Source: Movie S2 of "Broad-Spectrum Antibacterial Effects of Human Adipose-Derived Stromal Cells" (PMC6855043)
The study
The authors culture ASCs from the subcutaneous fat of human donors, bring them into contact with gram-negative and gram-positive bacteria, including species found in periodontitis or chronic wounds, and examine how cells and bacteria behave together.

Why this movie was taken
It is part of the live imaging of ASCs with one gram-positive bacterium, Streptococcus sanguinis (Sg). The panel is labelled "Sg + ASCs". ASCs at about 70% confluence were stained with CellTrace Far Red (red); bacteria were stained beforehand with the green dye CFSE and added at a 1:100 multiplicity of infection. Overlap of red and green appears yellow. Single panel, spinning-disk confocal. The methods give 14 h of monitoring for these time-lapses, but the period covered by this movie, the frame interval and the scale are not stated, and no clock is visible in the first and last frames. The white arrow was added by the authors; its position differs between those frames, and the field may also change.

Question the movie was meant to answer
How do the stromal cells and the bacteria behave towards each other over time?

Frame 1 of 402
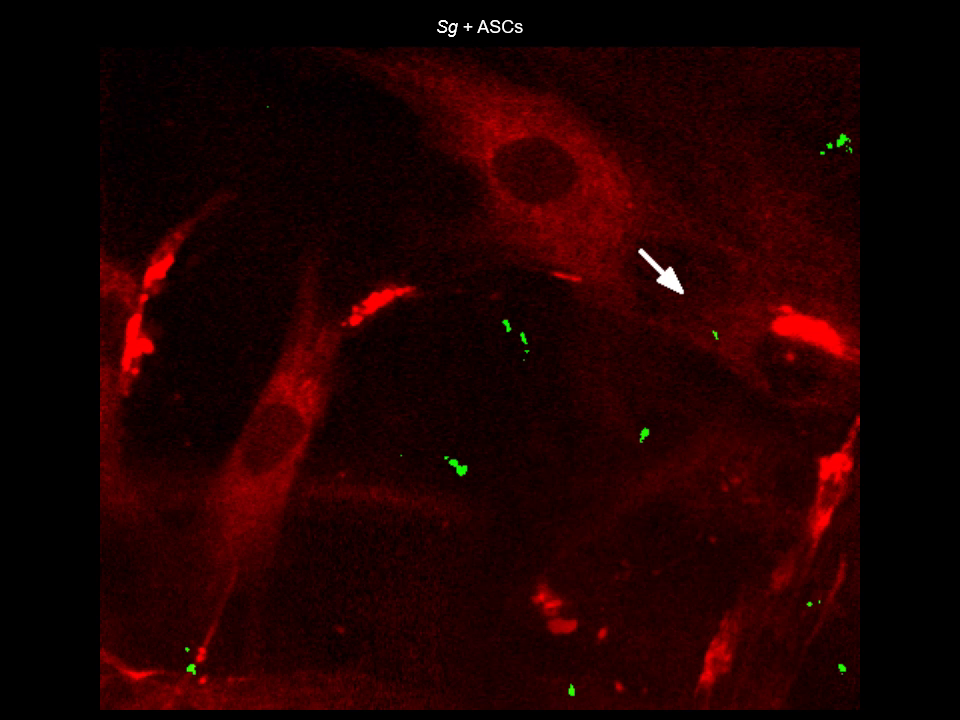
Adipose-derived stromal cells are adherent, fibroblast-like mesenchymal cells that spread and crawl by extending actin-rich protrusions, gripping the substrate and retracting their rear. They are not professional phagocytes, but related stromal cells can bind and take up particles and bacteria. Here they meet Streptococcus sanguinis, a non-flagellated coccus that grows in chains and colonises oral surfaces. Because it cannot swim, contact should depend on settling, drift, adhesins or the stromal cells' own movement. The experiment asks whether the two ignore each other, adhere, or end with bacteria inside the cells.

At the start the stromal cells look well spread and intact: CellTrace, which binds proteins covalently, fills elongated cell bodies and tapering processes and leaves smooth oval nuclei darker. Some cells carry much brighter, lumpy CellTrace deposits, probably dye-rich vesicles or thick, folded regions. The CFSE-labelled streptococci form sparse short chains and small clumps, several in the dim spaces between cell bodies, one beside a thin process, and one near the arrow over a faintly labelled, thin part of a cell. No clear overlap of the two dyes is visible, so uptake is not evident yet. Dim areas may still hold thin lamellae, and one optical plane cannot exclude surface attachment.

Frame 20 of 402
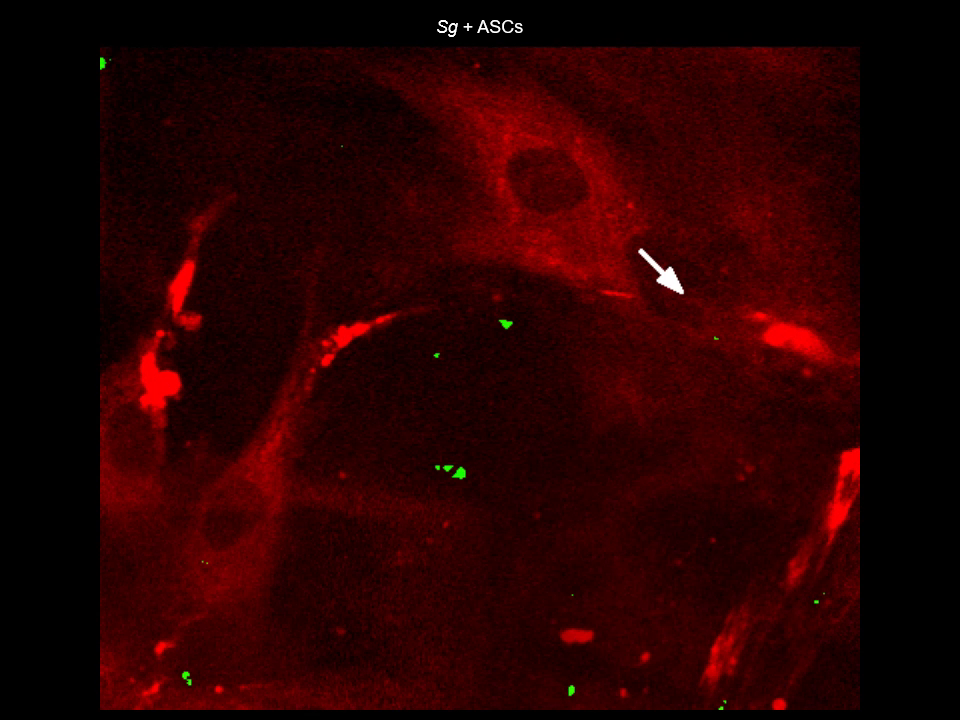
The stromal cells are crawling and reshaping, while the streptococci fall into a held group and a loose group. In the spindle-shaped cell, the nucleus and surrounding cytoplasm steadily shift toward the end with the thin process, as the opposite end narrows into a tail. This is probably nucleus and body being drawn forward by actomyosin while the rear still grips. The large upper cell shifts much less. At the left edge, a neighbour's nucleus becomes clearer and the CellTrace-rich deposits beside it grow into rounded lobes, which could be surface blebs or vesicle-laden folds.

The central streptococcal clump, the one near the thin process and the small one by the arrow keep nearly the same places, so they are probably attached to substrate or cell. Others come and go between frames, as expected for bacteria drifting through the focal plane. The arrowed bacterium looks smaller and dimmer, possibly from focus. Tiny CFSE specks now overlie the crawling cell's body, but a single sighting does not establish uptake.

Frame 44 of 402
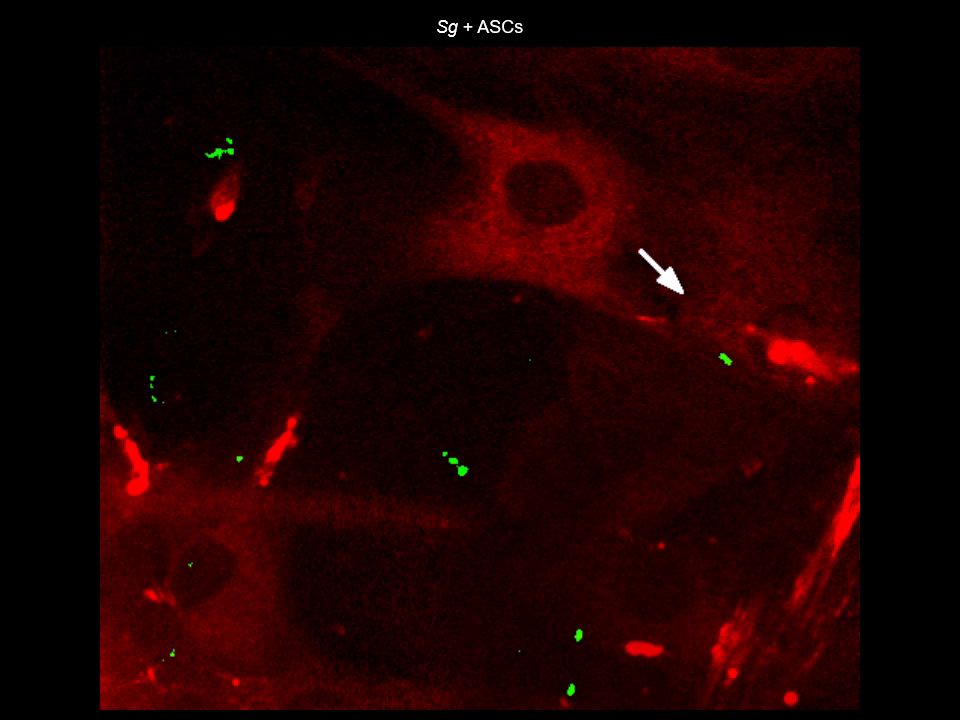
The spindle-shaped cell is now pulling in its tail. Its nucleus keeps moving away from the CellTrace-rich end, and that end shortens and follows the body, as expected when rear adhesions release and actomyosin contracts. In the neighbour at the left edge, the CellTrace-bright strand thins to a thread and then parts: the near portion is drawn toward the cell body, while the far portion shortens in the opposite direction. That suggests a stretched process giving way, although two overlapping cells pulling apart would look similar. The large upper cell's nucleus stays nearly in place.

The CFSE-labelled bacterium by the arrow becomes brighter and shifts in the same direction as the adjacent CellTrace-rich structures, while the central clump and one near the bottom stay put. This argues against field drift and suggests that the arrowed bacterium is carried on or in the cell, whereas the others are probably held by the substrate or by thin cell margins. More streptococci appear around the retracting cells, but the dyes do not clearly overlap, so uptake remains unproven.

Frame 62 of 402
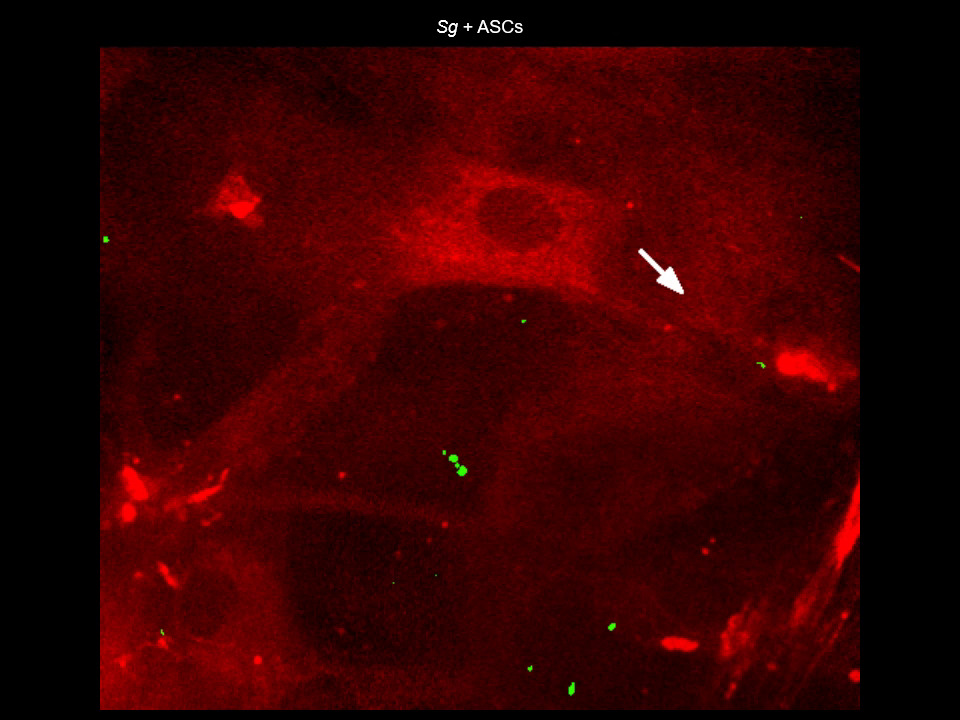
The large upper cell is now on the move. Faint cytoplasm toward the left-edge neighbour becomes a broad band, and the nucleus, almost still until now, shifts toward it, suggesting a lamella spreading with the cell body drawn after it. CellTrace signal also rises across the whole field and the nuclear edge blurs, so focus or display gain may exaggerate the band's growth. Beside the neighbour, the detached CellTrace-rich strand shortens and folds toward the lobes, suggesting continued retraction.

A streptococcal clump appears beside this band, shifts slightly and compacts, then is gone. Detachment, drift out of focus or capture are all possible. The arrowed bacterium dims but moves closer to the CellTrace-rich structure. Near the bottom, another travels almost in step with a CellTrace-bright body, while its neighbour and the central clump stay fixed. This strengthens the case that some bacteria are carried by cells, probably attached or internalised; without clear dye overlap, which one remains open.

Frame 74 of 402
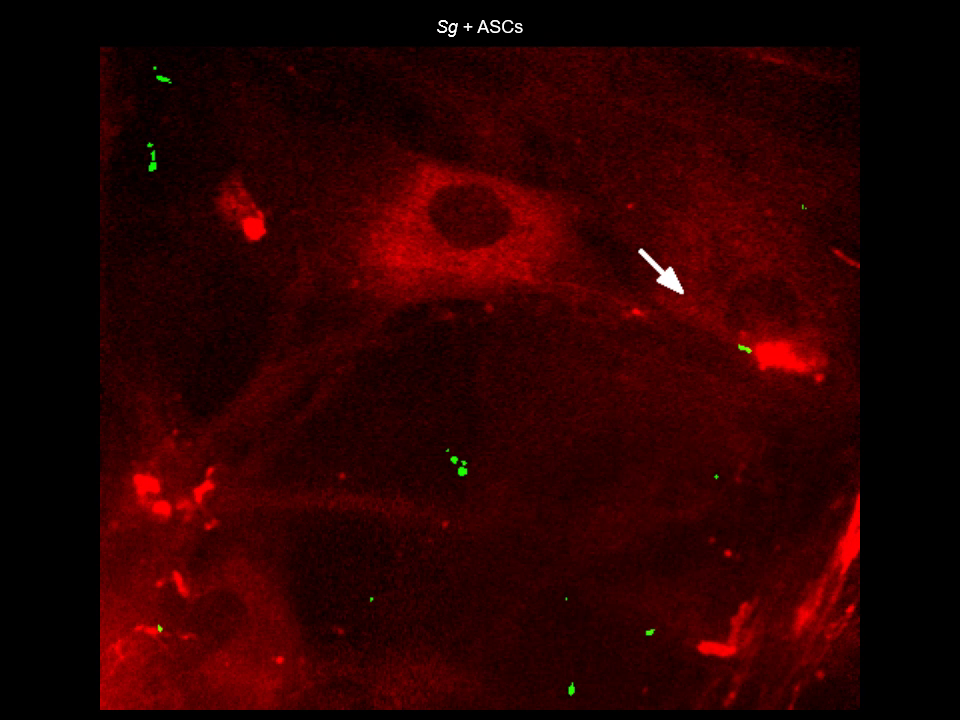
The large upper cell is translocating its body: its nucleus advances steadily toward the left-edge neighbour while the cytoplasm behind it thins, as expected when actomyosin draws the cell forward. The band ahead does not keep widening but fades and splits into strands, so I correct my lamella reading: it looks more like a process under tension, its earlier breadth probably exaggerated by focus or gain.

The arrowed streptococcus now shows mixed CFSE and CellTrace signal, and it moves with the adjacent CellTrace-rich structure beside a nucleus that has come into view. The lower-left cell holds a similar speck. This strengthens association with cells and makes uptake more plausible, although surface attachment within one optical section could give the same overlap. The bacterium near the bottom still travels in step with its CellTrace-bright body while its neighbour stays fixed. Another clump briefly joins the central group and then disappears, suggesting that encounters need not lead to lasting attachment.

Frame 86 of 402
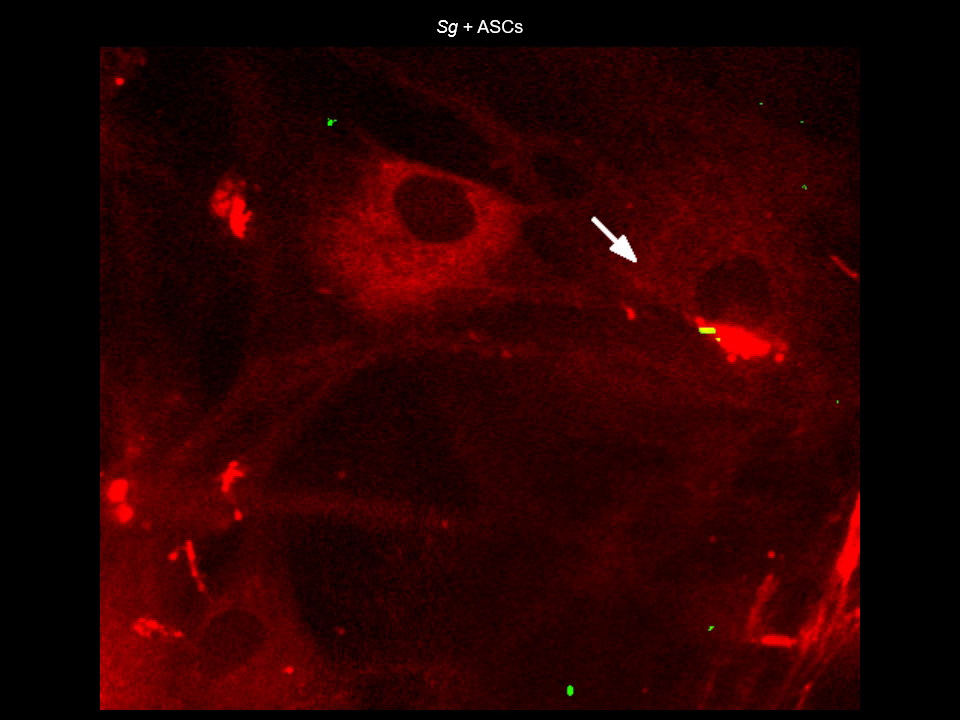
The stromal cell pushes CellTrace-rich material past the arrowed streptococcus, which looks like a pseudopod reaching around it; the authors' legend places pseudopod formation at this arrow. Early in the interval the CellTrace-rich structure still ends just behind the bacterium. By its end a narrow tip lies nearly half a nuclear diameter beyond it, CellTrace signal around the bacterium has almost doubled, and bacterium, structure and dim nucleus have moved together toward the large upper cell. A second small mixed speck lies beside it. Late endosomes and lysosomes move to forming phagocytic cups in a non-professional phagocyte (PMC10356898), so an advancing cluster of dye-rich vesicles would fit engulfment, but one image plane cannot exclude a fold over or under a surface-bound bacterium. Near the bottom, another streptococcus still travels with its CellTrace-rich body.

The central clump rearranges and then vanishes while the bottom one stays put, so its hold was not permanent; detachment, loss of focus and capture all remain possible. The lower-left mixed speck also disappears, weakening that case.

The large cell keeps advancing, its rear tapering to a thread. The strands I called its process now run beneath it and beyond, so they probably belong to another cell.

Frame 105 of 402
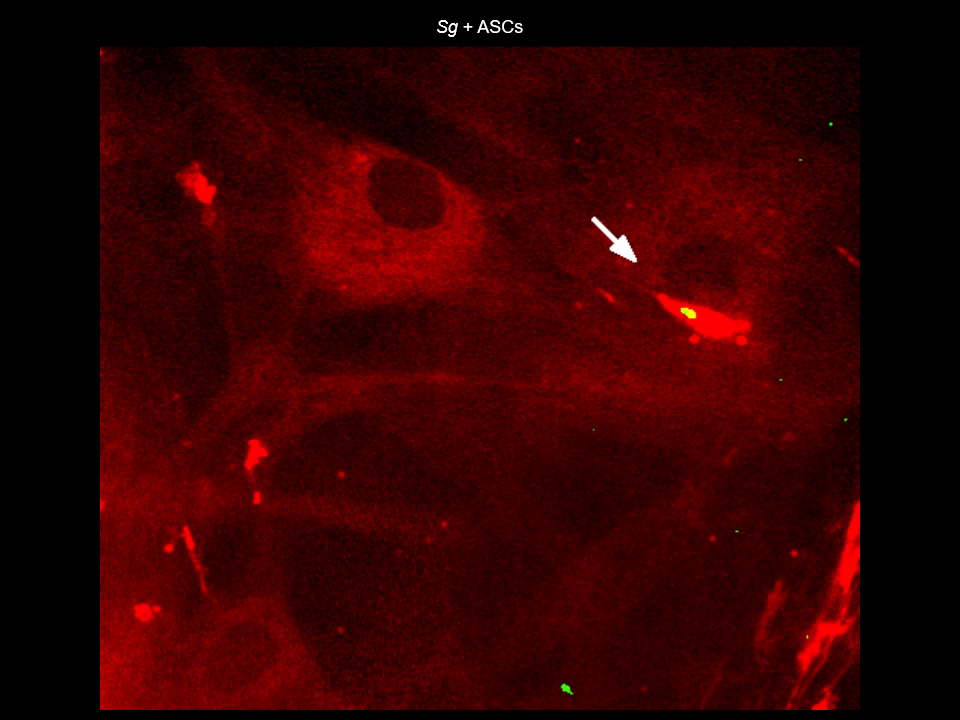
The stromal cell beside the arrow keeps its pseudopod-like tip extended, about half a nuclear diameter beyond the streptococcus, while tip, bacterium and dim nucleus advance together. Mixed CFSE and CellTrace signal once at the leading edge is now flanked by the CellTrace-rich structure, and the smaller speck is no longer separate. This favours engulfment into a vesicle-rich region, although folding over a surface-bound bacterium remains possible.

A second cell, near the lower right, may repeat the approach: its streptococcus moves steadily into the retracting CellTrace-bright bodies and ends as a tiny mixed speck, small enough that its identity is uncertain. Its dimming could reflect focus or degradation. The bottom clump stays put, its shape barely altered, so it is probably still anchored.

The large upper cell continues forward, its tapered rear rounding up, probably after releasing its tail. A gap opens between it and the strands below, supporting their assignment to another cell. Ahead, the neighbour's lobes move away and compact.

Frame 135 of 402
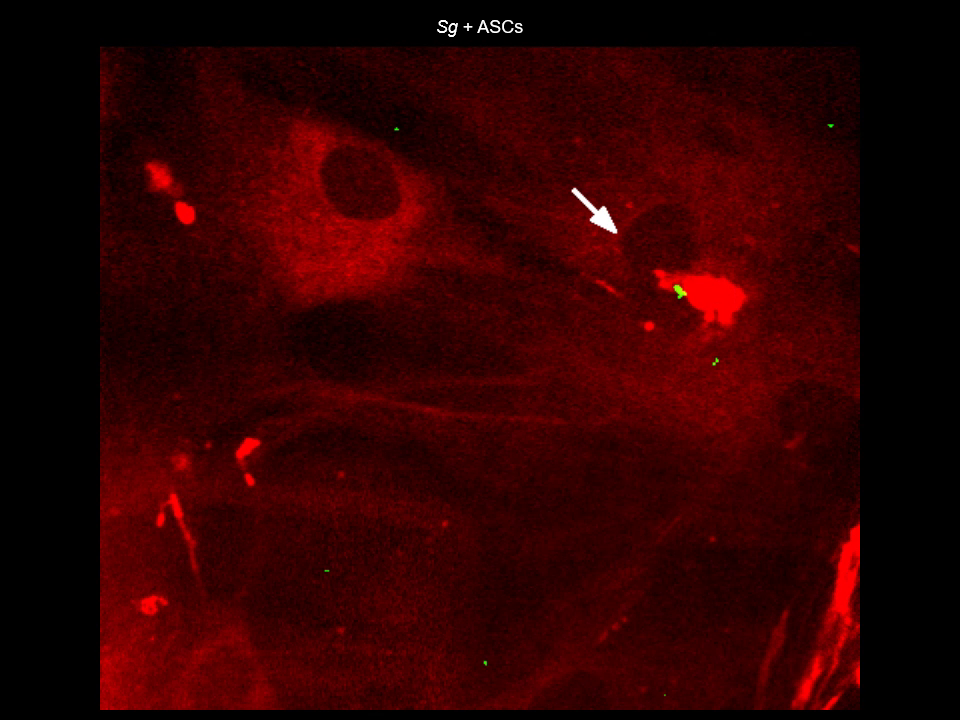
The arrowed stromal cell extends its CellTrace-rich tip furthest, about 0.6 of a nuclear diameter beyond the streptococcus, near the middle of this interval, and then draws it back. The structure gathers from a stretched wedge into a compact, lobed mass beside the dim nucleus, as expected if a pseudopod retracts around its target or the body contracts. The streptococcus moves with the mass, whereas the dim nucleus advances about twice as far, so that nucleus may belong to a different cell. By the end the bacterium sits in a notch at the leading edge and CFSE increasingly dominates the mixed signal. My earlier placement within the structure was therefore too firm: a neighbouring compartment or the cell surface would also fit. Persistent CFSE gives no sign of degradation yet.

Behind the mass, a tiny CFSE speck shifts in the same direction at every step and faster than the mass, so another bacterium or fragment is probably carried too. The lower-right mixed speck is gone, leaving that apparent second uptake unresolved. The bottom clump holds until partway through, then vanishes, showing that its attachment or its focus did not last.

The large upper cell advances steadily as its trailing cytoplasm shortens. Ahead, the neighbour's CellTrace-rich lobes resolve into two rounded bodies, moving away while the strand below them fades, probably continued retraction.

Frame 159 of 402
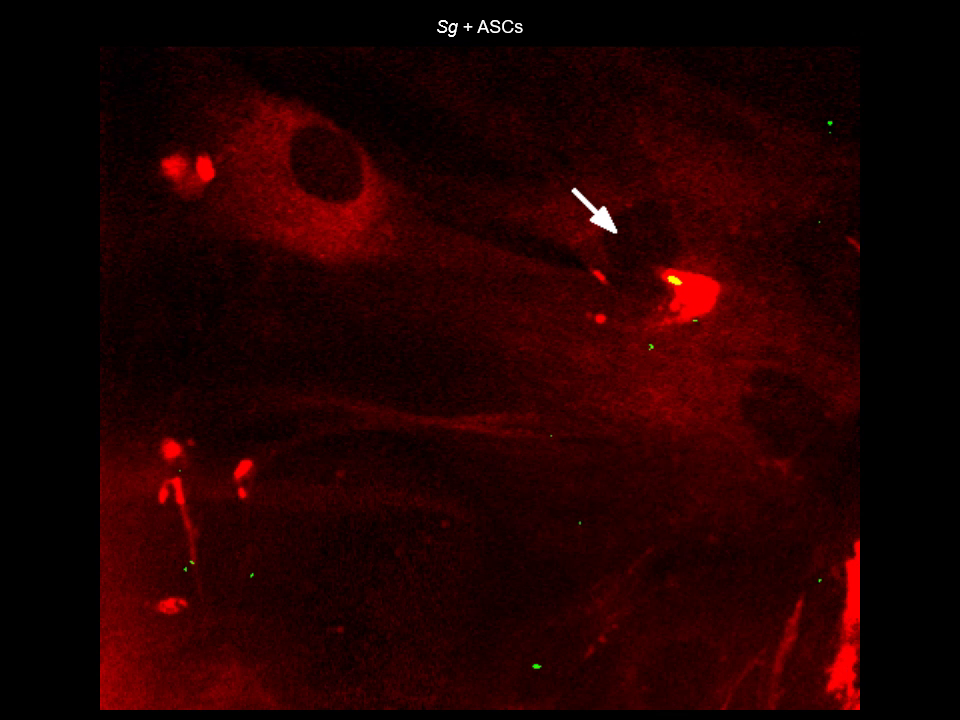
The arrowed stromal cell still carries its streptococcus, now overlapping the front corner of its CellTrace-rich mass rather than sitting in a notch. The mixed signal appears early and persists while bacterium and mass first pause, the bacterium slipping back slightly, and then advance together as the mass smooths into a wedge. A streptococcus near the upper right stays fixed, so this is not field drift. Sustained co-movement favours uptake near a vesicle-rich compartment, but a surface-bound bacterium above or below it would look the same. The tiny CFSE speck that trailed the mass keeps moving steadily and passes beneath it to lie ahead, and a second speck appears at the mass's lower edge; both seem to move with cells rather than drift. A caution comes from a streptococcal chain beside a CellTrace-bright particle in the lower left: it shows the same overlap briefly, then is gone, probably drifting with cell debris.

The large upper cell withdraws its broad lower flank and narrows into a spindle as its nucleus advances, suggesting adhesion release and contraction. The two rounded bodies ahead first move away, then swing back toward it, so my reading of steady retraction was too simple. Another cell's nucleus moves inward from the right edge.

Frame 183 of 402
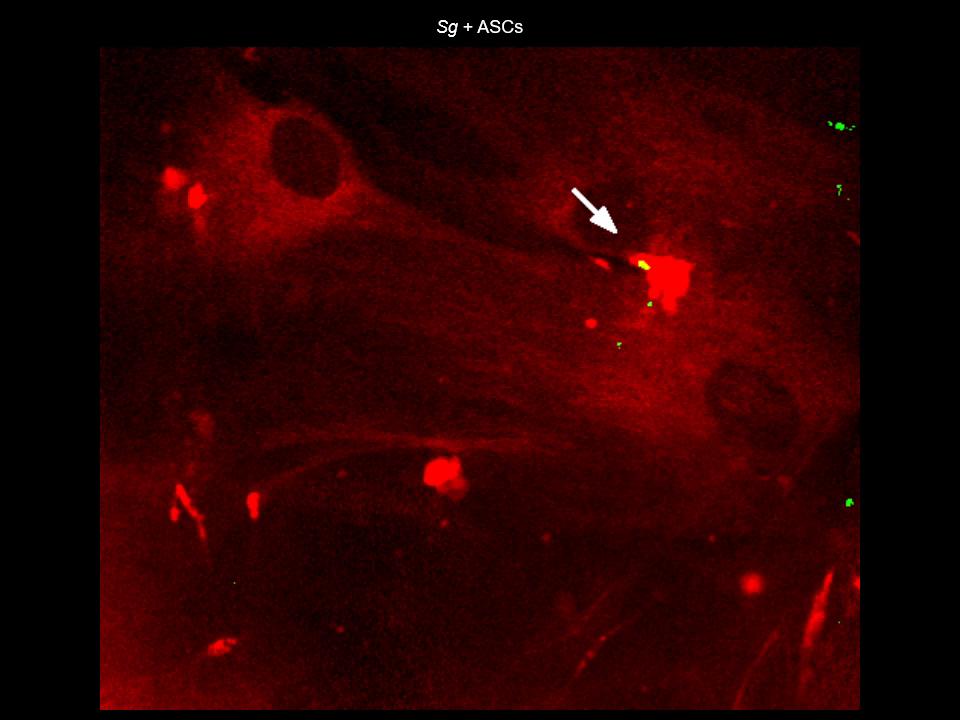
The arrowed stromal cell continues to carry its streptococcus forward, so their association is sustained. The bacterium, CellTrace-rich mass and dim nucleus advance together toward the large upper cell, with the mixed signal still at the mass's leading corner. A tiny CFSE speck at the mass's lower edge moves with them, while another just below travels in step with the right-hand cell's advancing nucleus. More than one cell may therefore be carrying bacteria, although surface attachment still fits as well as uptake.

Elsewhere contacts are brief: bright paired chains appear beside the large cell's lower flank and are soon gone, without visible capture. Streptococci persist near the upper right and become more numerous, more likely through arrival or focus than growth, since division dilutes CFSE.

The large cell withdraws more of its lower flank as its nucleus advances. Below it, CellTrace-bright clumps appear abruptly in different places, probably drifting cell fragments.

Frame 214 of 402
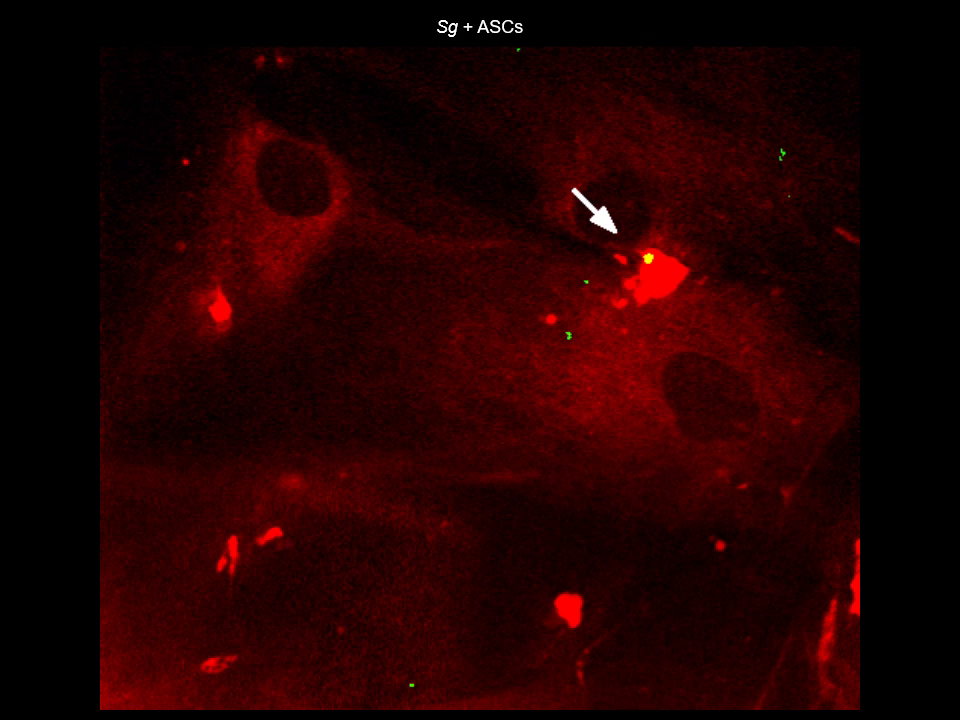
The arrowed stromal cell still keeps its streptococcus, but its advance has almost stopped. Its CellTrace-rich mass rounds up and gains small lobes, and the mixed signal shifts along the edge toward the nucleus, fitting vesicle rearrangement or contraction around a retained bacterium. CFSE stays bright, so there is no sign of breakdown, and surface attachment remains possible.

The right-hand cell keeps moving. I assigned one tiny CFSE speck to the arrowed mass, but it now pulls away and travels with its companion, a CellTrace droplet and the right-hand nucleus, so this cell more likely carries both. The upper-right streptococci vanish while others appear nearby and hold, so attachment there is replaceable.

The large upper cell turns: its nucleus moves toward its lower flank and its cytoplasm narrows into a tongue. The two rounded bodies become one, stretch, then compact while moving the same way, so they may be linked to this cell rather than its neighbour.

